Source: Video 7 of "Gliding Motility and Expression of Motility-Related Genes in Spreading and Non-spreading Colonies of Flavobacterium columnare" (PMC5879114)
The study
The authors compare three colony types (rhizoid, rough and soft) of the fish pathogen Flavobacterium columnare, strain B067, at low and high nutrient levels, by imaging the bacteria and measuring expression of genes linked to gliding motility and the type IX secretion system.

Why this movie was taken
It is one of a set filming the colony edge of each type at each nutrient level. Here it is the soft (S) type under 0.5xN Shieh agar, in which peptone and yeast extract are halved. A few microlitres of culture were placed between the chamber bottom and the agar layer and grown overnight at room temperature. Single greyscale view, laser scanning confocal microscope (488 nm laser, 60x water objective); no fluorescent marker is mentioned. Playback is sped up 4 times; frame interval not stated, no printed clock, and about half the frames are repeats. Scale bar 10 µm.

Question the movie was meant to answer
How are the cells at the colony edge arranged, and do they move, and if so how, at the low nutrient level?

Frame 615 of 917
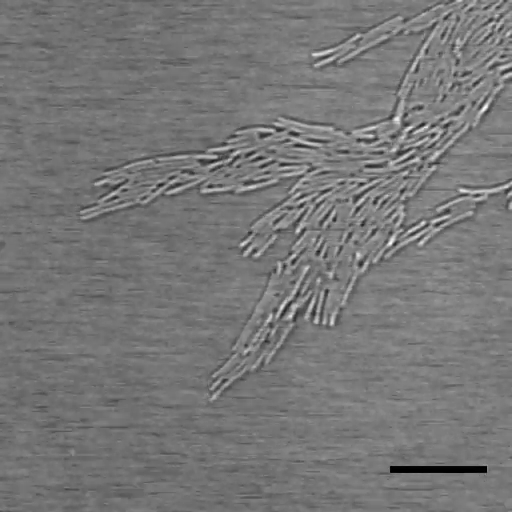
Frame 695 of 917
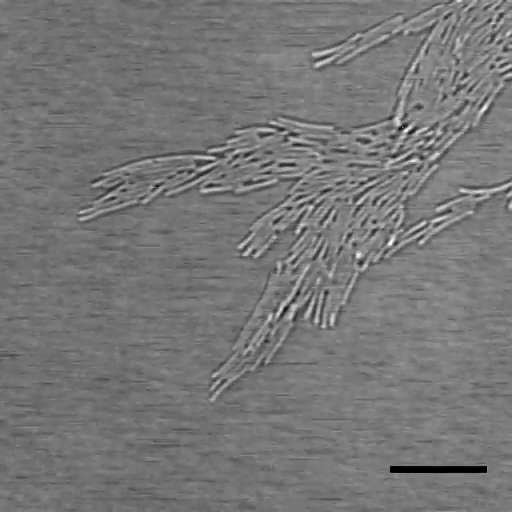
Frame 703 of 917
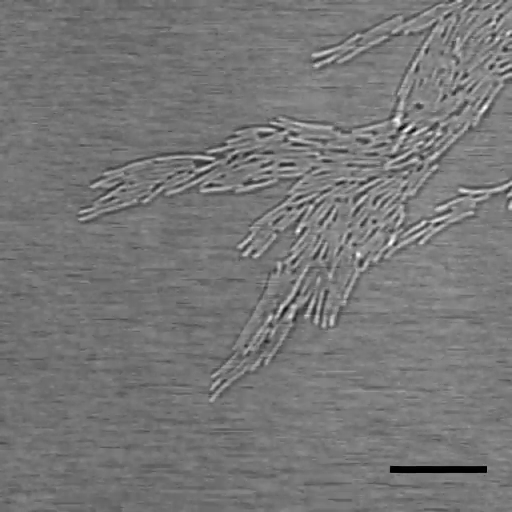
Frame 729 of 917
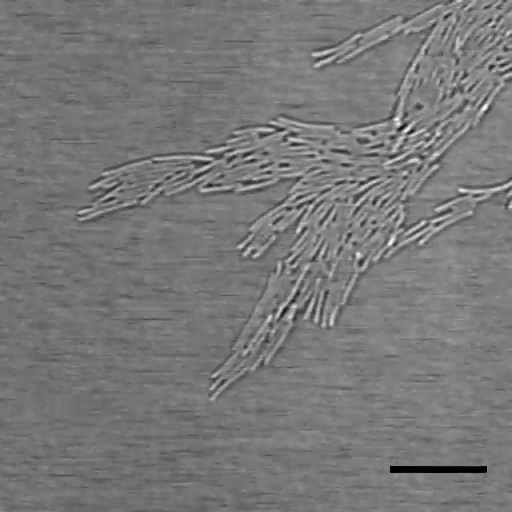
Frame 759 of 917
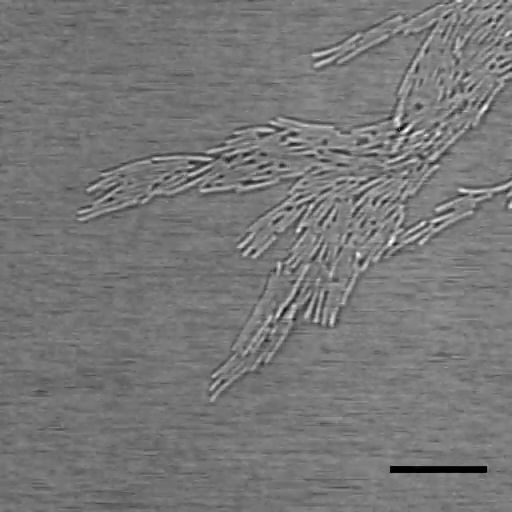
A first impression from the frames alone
Rods stop when they draw level with a stationary tip rod, as if meeting a limit line. In the frames, the tip's second rod slides steadily along its stationary leader, becomes level with it around frame 695, and then barely moves. The notch rod advances until its pole reaches the tip, and the leading shoulder rod curves in and approaches the same level by the end. A split, staggered front becomes a rounded one with its poles nearly lined up, and no rod clearly passes the old leader. Inference: the cells may be stopped by the edge of a liquid film under the agar, by the end of a deposited or conditioned track, or by loss of side contact once a pole has no neighbour beside it. Each would make the outermost rod a boundary rather than a leader pulling the tongue. The sample is only a few rods, so chance pausing remains possible.

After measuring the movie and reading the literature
One rod slows but still passes the leader
At the tip of one gliding bacterial tongue, one cell slows just after catching up with a stationary front cell but goes on to pass it by about half a micrometre, and the two other named cells slow or stop before that level, so a common limit line is not supported.

What is missing comes first: the claim needs many rods catching many leaders, and this movie offers one. Of three named rods, one drew level with the leader, and none stopped at its level.

The tongue is a finger of rods whose outermost member, the leader, hardly moves. The first reader saw a second rod slide beside it, draw level and barely move, with two others approaching the same line, and proposed a limit such as a film edge or loss of side contact.

The slide and the rounder final front are real. Along the leader's axis, the leader stays within about 1.5 px of its start. The second rod draws level at frame 625-629, earlier than stated, and slows at 661-669, already about 2 px ahead. Relative speed drops from 4.1 to about 1.1-1.2 px per 100 frames. It still creeps on and finishes 4.2-4.7 px, about 0.45 µm, beyond the leader. The level was crossed.

The others do not share the line. The notch rod's visible pole halts about 16 px short. The shoulder rod slows when 9-10 px behind and is still advancing, 5 px short, at the end. The reader's refuting condition of slowing at an unrelated position is also met: the second rod stood nearly still for about 150 frames when 13-14 px behind.

Some measurements favour the reader. After crossing, 4 of 5 fifty-frame windows were slow against 4 of 12 before, and the long steady run from about frame 201 ends close to level. With one rod, this cannot separate a positional rule from stop-and-go gliding.

Drift is small and removed by leader-relative measurement. The tongue base stays active.

Among five other movies, three are near static and Video 3 gave no clean case. Video 9, another colony type at a much slower time scale, has one readable event: lagging rods draw level, hold for about 18 frames, then advance about 13 px past the old leader (by eye). The hold mildly favours slowing near level; the advance speaks against a fixed boundary.

The paper describes gliding along neighbours among motile and non-motile cells and shows this tongue as a still; Figures 1 and 2 show plate colonies and growth. It does not discuss stopping. Leading rafts, trails and surface-tension limits are known in other bacteria.

Seen: one rod slows after drawing level, then passes. Untested: the cause. Not supported: a stop, a shared level or a limit line. A contact-dependent slowing survives at low probability.

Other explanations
1. Loss of side contact slows a pole with no neighbour beside it (about 17%). For: 1 of 1 rod that came level slowed just after, about 3.5-fold; one Video 9 group also paused near level. Against: it still advanced; it had paused before for no such reason; two rods slowed at other positions. How much flank contact remained was not measured. 
2. Edge of a liquid film or end of a conditioned track (about 10%). Against: the rod crosses the level; no film edge is visible; in Video 9 fronts advance after pausing and a detached rod lies ahead of its tongue. A slowly yielding edge fits a pause followed by advance and is not excluded; in Video 9 that detached rod also holds near y 222 from frame 100 to 135, and the tongue beside it reaches about the same height, which could be chance. 
3. Shared loss of push, or crowding at the tip (about 6%). For: the notch and second rods both slow within about frames 650-730; the tongue-front activity index peaks mid-movie (6.5) and ends at 4.6, though it began at 4.9. Against: the tongue base stays active (6.7-9.4 throughout). 
4. Artefact of drift, focus or repeated frames (under 3%): leader-relative, same at three thresholds.

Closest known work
Nearest, opened: PMC5879114, same movie; gliding along neighbours, motile and non-motile cells. Left over as new: only the measured track of one rod (slowing about 0.2 µm past level, ending about 0.45 µm ahead), which does not establish a rule. 
PMC7918930 (opened, passages): F. johnsoniae; small clusters move outward at branch tips, extracellular fibres at the leading edge; no rod-by-rod stopping. 
PMC5253354 (opened, passages): P. aeruginosa twitching between agar and surface; leading rafts needed to enter new territory, furrows guide cells; different motility machine. 
PMC2230681 (opened, passages): Myxococcus model with stalls on collision and trail following; different organism. 
PMC4616241 (search abstract only): surface tension restricts B. subtilis swarms. 
PMC8481357, PMC4094633 (search abstracts only): F. johnsoniae moving microcolonies; F. columnare morphotypes.

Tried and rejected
First pole tracker jumped to the leader; replaced by bands in a straightened frame. Whole-track break fit gave frame 713 because early frames held bad edge values; replaced by frames 401-917. One script crashed. Lower finger as a second test: its tip poles barely move, uninformative. General slow-down: not supported at the tongue base. Videos 5, 6, 8 as controls: near static. Video 9 was read by eye on gridded frames, not tracked. Video 4 not opened (limit of five).

